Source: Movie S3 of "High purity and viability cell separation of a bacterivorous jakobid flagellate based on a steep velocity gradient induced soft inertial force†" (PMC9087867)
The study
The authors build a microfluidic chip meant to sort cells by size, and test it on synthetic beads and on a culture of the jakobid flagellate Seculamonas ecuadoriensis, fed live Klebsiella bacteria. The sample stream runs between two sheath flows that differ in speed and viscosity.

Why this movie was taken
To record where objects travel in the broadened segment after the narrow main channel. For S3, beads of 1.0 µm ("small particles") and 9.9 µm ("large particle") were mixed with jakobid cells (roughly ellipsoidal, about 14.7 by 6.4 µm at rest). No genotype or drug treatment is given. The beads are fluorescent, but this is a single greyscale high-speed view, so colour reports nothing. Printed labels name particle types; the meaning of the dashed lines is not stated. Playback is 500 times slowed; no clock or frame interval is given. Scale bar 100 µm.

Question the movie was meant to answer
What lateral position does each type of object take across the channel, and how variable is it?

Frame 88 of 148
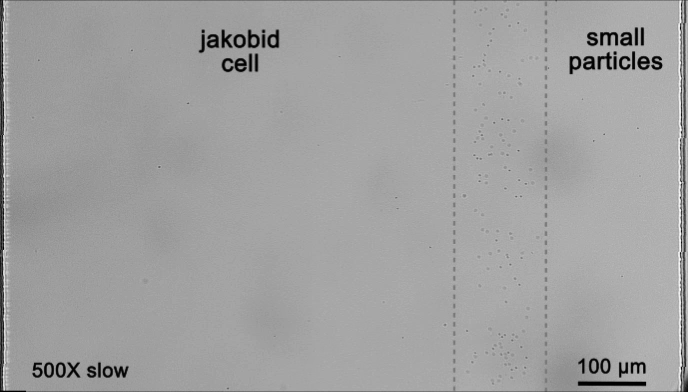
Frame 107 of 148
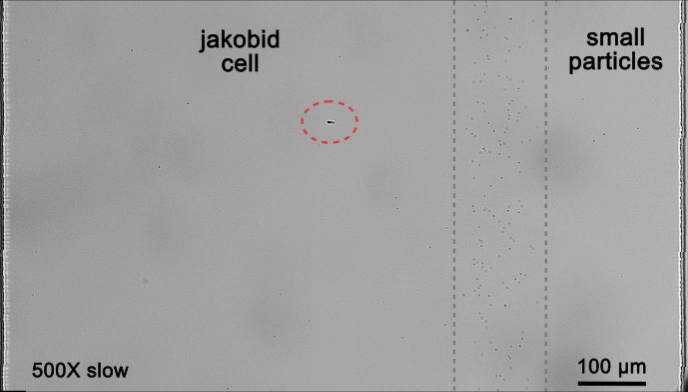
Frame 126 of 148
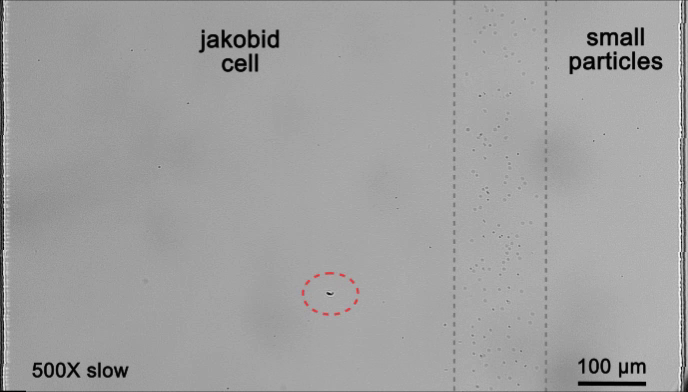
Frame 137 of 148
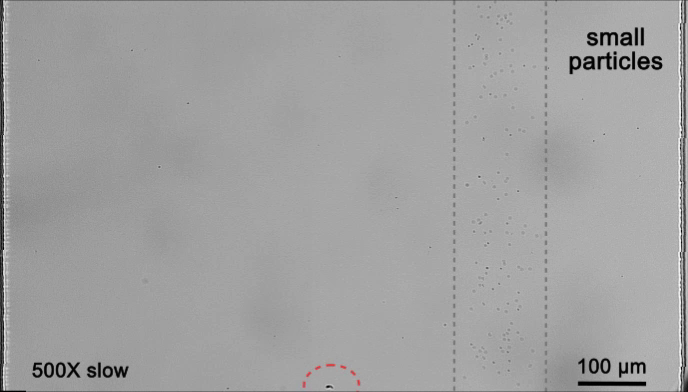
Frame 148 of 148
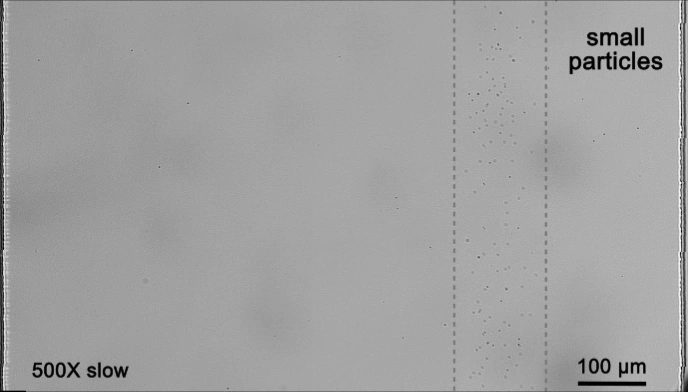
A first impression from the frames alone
The jakobid travels with its long axis across the flow and seems to log-roll instead of tumbling. In every sampled frame of its passage the cell lies across the flow and never turns end over end, while its curved end changes sides. Shear across the channel depth would make this a roll about the long axis. In simple shear of a Newtonian fluid, weak inertia generally pushes elongated particles toward tumbling, so persistent log-rolling needs an explanation. One possibility (inference) is that the widening stretches fluid sideways and swings the long axis across the stream. Others are elastic fluid effects, if a sheath contains polymer, or the entry orientation. If the widening sets the orientation, the pose seen here is not the pose in which the cell migrated in the narrow channel, which matters for deciding which cell dimension governs sorting.

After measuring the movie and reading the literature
A flagellate rolls sideways down a wide channel
One crescent-shaped flagellate (1 of 1 labelled in this movie) drifts down a wide microchannel lying across the flow and appears to roll about its long axis like a log, which ordinary fluid mechanics allows; why it lies across the flow is untested.

Two tests this finding needs could not be run: a view in depth, to see the roll directly, and the same cells scored before and after the widening. All else concerns one cell.

Seculamonas is a small, bent, elongated swimmer. Here one marked cell is carried down a channel about a millimetre wide and 24 um deep. In 35 of 35 unique frames measured its long axis stays within about 9 degrees of straight across the channel (mean -0.4, SD 4.6 degrees) and its apparent length hardly changes (CV 4%). The bend meanwhile points one way along the flow, flattens, points the other way and returns, fitting a sine wave with a period of 20.8 unique frames (R2 0.90), the dark end staying on the same side. A body turning about its long axis would look like this. With 1.7 turns at 8 by 3 pixels, rolling is an inference, and active bending is not excluded. The cell's forward position also wavers at the roll period, which I cannot explain.

Rolling needs no special cause. It is one of the classical orbits of an elongated body in shear, and which orbit is followed depends on the start. Weak inertia favours tumbling, but by my estimate too slowly to matter in under two turns. The roll distance, about 328 um, would suit a cell 2.6 um from mid-depth, though that height was solved for, not measured. Elastic effects are unlikely given the sheath recipes.

Why it lies across is untested. Fig. S1b shows another cell in the narrow channel lying along the flow, once apparently end-on, under different sheaths. A simple model with 20-fold widening puts about half of randomly oriented ellipsoids within 10 degrees of across, against about 1% without it. Yet none of those entering near the tumbling plane got there; they reached about 47 degrees, and the S1b cell looks like such a tumbler. The only other elongated object in the segment, of unknown identity, swung away from the cross-flow pose. Chance entry is as likely as the widening.

Sampled frames of Movies S1 and S2 had no labelled jakobid. The paper shows the pose in the Fig. 5a inset without comment. It already judges size from the narrow-channel pose and uses the minor axis, so the first reader's warning has limited bite. Nearest opened paper on the motion is the review PMC8000912; what remains new is one measured roll of a jakobid.

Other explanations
(1) Entry orientation or chance, possibly a cell chosen for display: about 45% as main cause of the pose. For: the second elongated object (x about 495 px, frames 17-67) shifts from near-transverse to about 55-75 deg off transverse by frames 60-65 (visual trend, automatic angles contaminated by neighbours); near-pure tumblers are not aligned by the modelled widening. Against: with random entry, the model makes cross-flow poses common only after widening.
(2) Elastic fluid effects: under 5%. One sheath is PBS, the other glycerol, Pluronic F-127 and Tween 20; HPC was a channel pre-treatment. Not tested by rheology.
(3) Active bending or flagellar beating instead of rolling: about 15%. For: only a projected outline at 8 x 3 px, 1.7 cycles. Against: one slow smooth sinusoid; a period of about 9 ms from stated flow rates, or 1.7 ms at 30 fps playback, is fast for a body bend (inference).
(4) Compression or resizing artefact: under 3%; changes are smooth over many unique frames.
(5) Small-amplitude kayaking: cannot be excluded below about 9 deg; counted with rolling.

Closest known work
Nearest opened, for the pose: PMC9087867 (source): Fig. 5a shows the cross-flow pose, S1b the along-flow pose upstream; rolling not described. Nearest opened, for the motion: PMC8000912 (passages): defines tumbling, kayaking and log-rolling, orbit set by initial condition, weak inertia sending prolate bodies to tumbling. What is left as new is only a measured roll of one jakobid. PMC9611947 (opened, passages): reviews rolling and tumbling in microchannels. PMC13161404 (opened, passages): Spirulina filaments perpendicular to flow in wide straight channels; long flexible helices, higher Re. PMC5589772 (opened, passages): Euglena sorted by shape, straight channel plus expansion; rotation noted, cross-flow pose not found in passages read. PMC10076066 and PMC11210288 (opened, passages): rods in extensional flows, not single cells. PMC3637725 (Trebbin 2013, NOT opened; title seen in a reference list): anisotropic particles align perpendicular to flow in narrow microchannels; possibly closest for geometry.

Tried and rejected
Went against or did not help: the model for near-tumbling entry (0% within 10 deg); the other elongated object; the unexplained forward oscillation, either height change or centroid offset. The cell moves at 10.63 px per frame, above the 99th percentile of small-bead steps (10.5) and above the large bead (9.2); this could fit a near mid-depth cell in the thinner fluid but was not used as proof. Angle and length showed no significant period of their own in a check (p 0.096 and 0.25), as did skew and contrast. Tracking of the second object first followed wrong particles; re-tracked in a check. No real-time roll rate: playback rate unavailable, and 30 fps at 500x would imply about five times the speed from stated flow rates. Searches on diverging channels found nothing close.

